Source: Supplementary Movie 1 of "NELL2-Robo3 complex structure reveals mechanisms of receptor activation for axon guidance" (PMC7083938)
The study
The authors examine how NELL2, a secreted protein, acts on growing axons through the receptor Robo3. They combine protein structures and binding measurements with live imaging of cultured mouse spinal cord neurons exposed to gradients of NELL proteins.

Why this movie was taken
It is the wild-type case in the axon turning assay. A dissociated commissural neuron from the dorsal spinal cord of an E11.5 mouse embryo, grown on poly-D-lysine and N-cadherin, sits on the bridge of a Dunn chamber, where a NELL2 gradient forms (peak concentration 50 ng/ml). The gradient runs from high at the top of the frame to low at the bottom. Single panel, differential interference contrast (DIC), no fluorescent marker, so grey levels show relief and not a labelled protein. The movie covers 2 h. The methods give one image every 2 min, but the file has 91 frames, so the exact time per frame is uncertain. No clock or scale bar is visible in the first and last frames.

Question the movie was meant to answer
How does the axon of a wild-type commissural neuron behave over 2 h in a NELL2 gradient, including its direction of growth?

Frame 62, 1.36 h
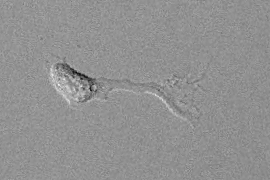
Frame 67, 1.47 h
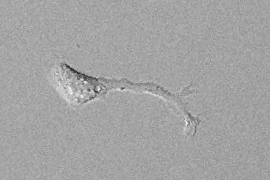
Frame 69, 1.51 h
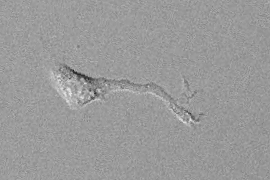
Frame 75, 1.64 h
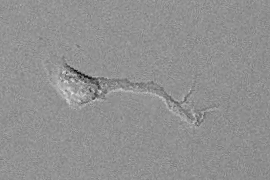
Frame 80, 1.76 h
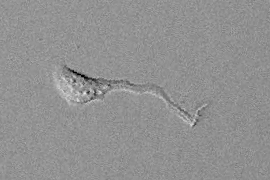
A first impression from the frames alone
The recurrent side-branch site lies where the growth cone had paused before its fast advance. Seen: up-gradient side processes arise from a short stretch of shaft at about 1.31, 1.42, 1.51, 1.64, 1.82 and 2.00 h, with the site absent or quiet between episodes. This stretch lies close to where the cone sat and fanned out at 0.93-1.00 h, just before the jump at 1.02-1.04 h. Known: in other neurons, places where a growth cone pauses can later become branch points. Inference: the paused cone may leave behind adhesions, actin regulators or splayed microtubules that keep this patch excitable. If so, a steering decision leaves a local memory in the shaft, here facing the repellent. The shaft shifts a little, so the match is approximate.

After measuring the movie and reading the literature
Side-branch site recurs, but not at a pause
In one filmed nerve cell the fibre kept sending side twigs from one short stretch of its shaft, but the body of the growing tip crossed that stretch in a few frames between two longer stays, so this cell does not show that twigs mark where the tip had paused.

A wild-type commissural axon turns away from NELL2, and afterwards its shaft repeatedly puts out thin side processes. The first reader proposed that they grow from the spot where the growth cone had paused. The tests that this needs came out against it or could not be run: the cone did not pause there in the one testable cell, the other movie starts too late, and there are no actin or microtubule markers.

The recurrent site itself is seen. Bases were marked in 23 of 32 frames, 21 of them 30-43 px from the bend and all 17 from frame 69 on. A flank measure that uses no marked branches peaks at 34-36 px. It is mostly on the high-NELL2 side. The base stayed in place while its gap to the cone grew from 19 to 27 px, so it is not a point at a fixed distance behind the tip.

The pause is not seen. The cone's centre was in this stretch in 4 of 91 frames, against 41 in each of two longer stays. In the frames quoted as the pause (43-46) it moved forward, also by an independent motion measure. The overlap with the cone in those frames is real (78% of bases), but a randomly shifted cluster does as well in 7% of placements. Two results soften my reading: the cone's filopodia reached the near part of the site in 28 of the first 46 frames, and the region of the long first stay was also active for a while, in frames 49-66, before falling quiet.

The site was also not silent before the reported branches. It was active in 10 of 11 frames 49-59, next to the up-gradient fan of the cone. By eye the fan's base slipped back in frames 53-61, and activity then spread almost to the bend while the shaft thickened. I infer that the branch is a trailing part of the cone. The measured backward trend is weak (p = 0.11) and the site was quiet in frames 47, 48 and 56, so I hold this at only 0.45. A chance place on a protrusive shaft, or a stalled wave of the kind described elsewhere, remain open.

The Robo3-/- axon also has a recurrent side branch, on its low-NELL2 side, with unseen cone history.

In the text and figures that I opened, the paper measures turning only. Branching at former pause points is already stated in a review; the primary paper could not be opened. What is left is one site in one cell.

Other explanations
1. Pause memory as written (first reader). For: 78% base overlap with the f43-46 cone (7.4% by placement); pause-derived branch sites are stated as known in a review. Against: cone centre in the patch in 4 of 91 frames. The long first stay gave no lasting site, though it was not inactive: a thin process near 11-15 px in f49-53, and 15-27 px active in 4 of 11 (f49-59) and 6 of 7 (f60-66) frames, then 0 of 25. 0.1.
2. Weaker form: a brief splayed stop (f43-46), or repeated filopodial contact (30-36 px covered in 28 of 46 frames), primes the patch. Coverage was greater at 12-30 px (46 of 46), which did not become the lasting site. 0.1.
3. Chance place on a generally protrusive distal shaft. For: one site, one cell; other processes on the proximal shaft in f23, f27, f31; Movie 2 has several active stretches. Against: 17 of 17 marked bases in one 13 px stretch from f69. 0.25.
4. Growth-cone-like actin wave stalling there. For: shaft thickening f61-75; such waves known. Against: no actin marker; wave direction not measured. 0.1.
5. Fixed distance behind the tip: gap varies more than base. Under 0.05.
NELL2-facing side: mostly up-gradient here, down-gradient in the Robo3-/- cell; one cell each and different shaft shapes, so cannot tell.

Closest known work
Nearest, opened: PMC8440873 (review) states that paused points contain growth cone remnants that act as precursors of branch sites, citing Szebenyi et al. 1998. Same: branch site related to past cone behaviour. Differs: here the site lies between the long stays of the cone body. What is left as new is only a single-cell example of a fixed, recurrent side-process site on a commissural axon in a NELL2 gradient.
PMC6793021 (Szebenyi 1998, primary paper): tried, not in the open collection.
PMC8714070 (opened): hippocampal branches from growth cone splitting or lamellipodia collapse within hours. Same: short-lived lateral branches. Differs: no repeated site, no gradient.
PMC5741660 (opened): growth-cone-like actin waves. Same: moving protrusive shaft episodes. Differs: hippocampal, actin-labelled.
PMC3549987 (opened): transient shaft protrusions destabilised through plexin A3 in zebrafish. Same: transient shaft protrusions. Differs: in vivo, other receptor.
PMC2845293 (growth cone-like waves and branching): tried, not open.

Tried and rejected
Fixed distance behind the tip: rejected. Drift: rejected, bend fixed. Hand-marking bias as the sole cause: unlikely, unsupervised profile and motion-energy cone agree. Dwell of the cone centre predicting the site: rejected. Filopodial coverage predicting the site: coverage is highest at 12-30 px, not at the site, but is substantial at its near edge. Steady backward carry-over of the fan: not established, p = 0.11. Movie 2 as a pause test: no clear relation of flank activity to dwell, few frames behind the cone, no conclusion. Literature searches for repellent-induced branch memory gave no direct match.

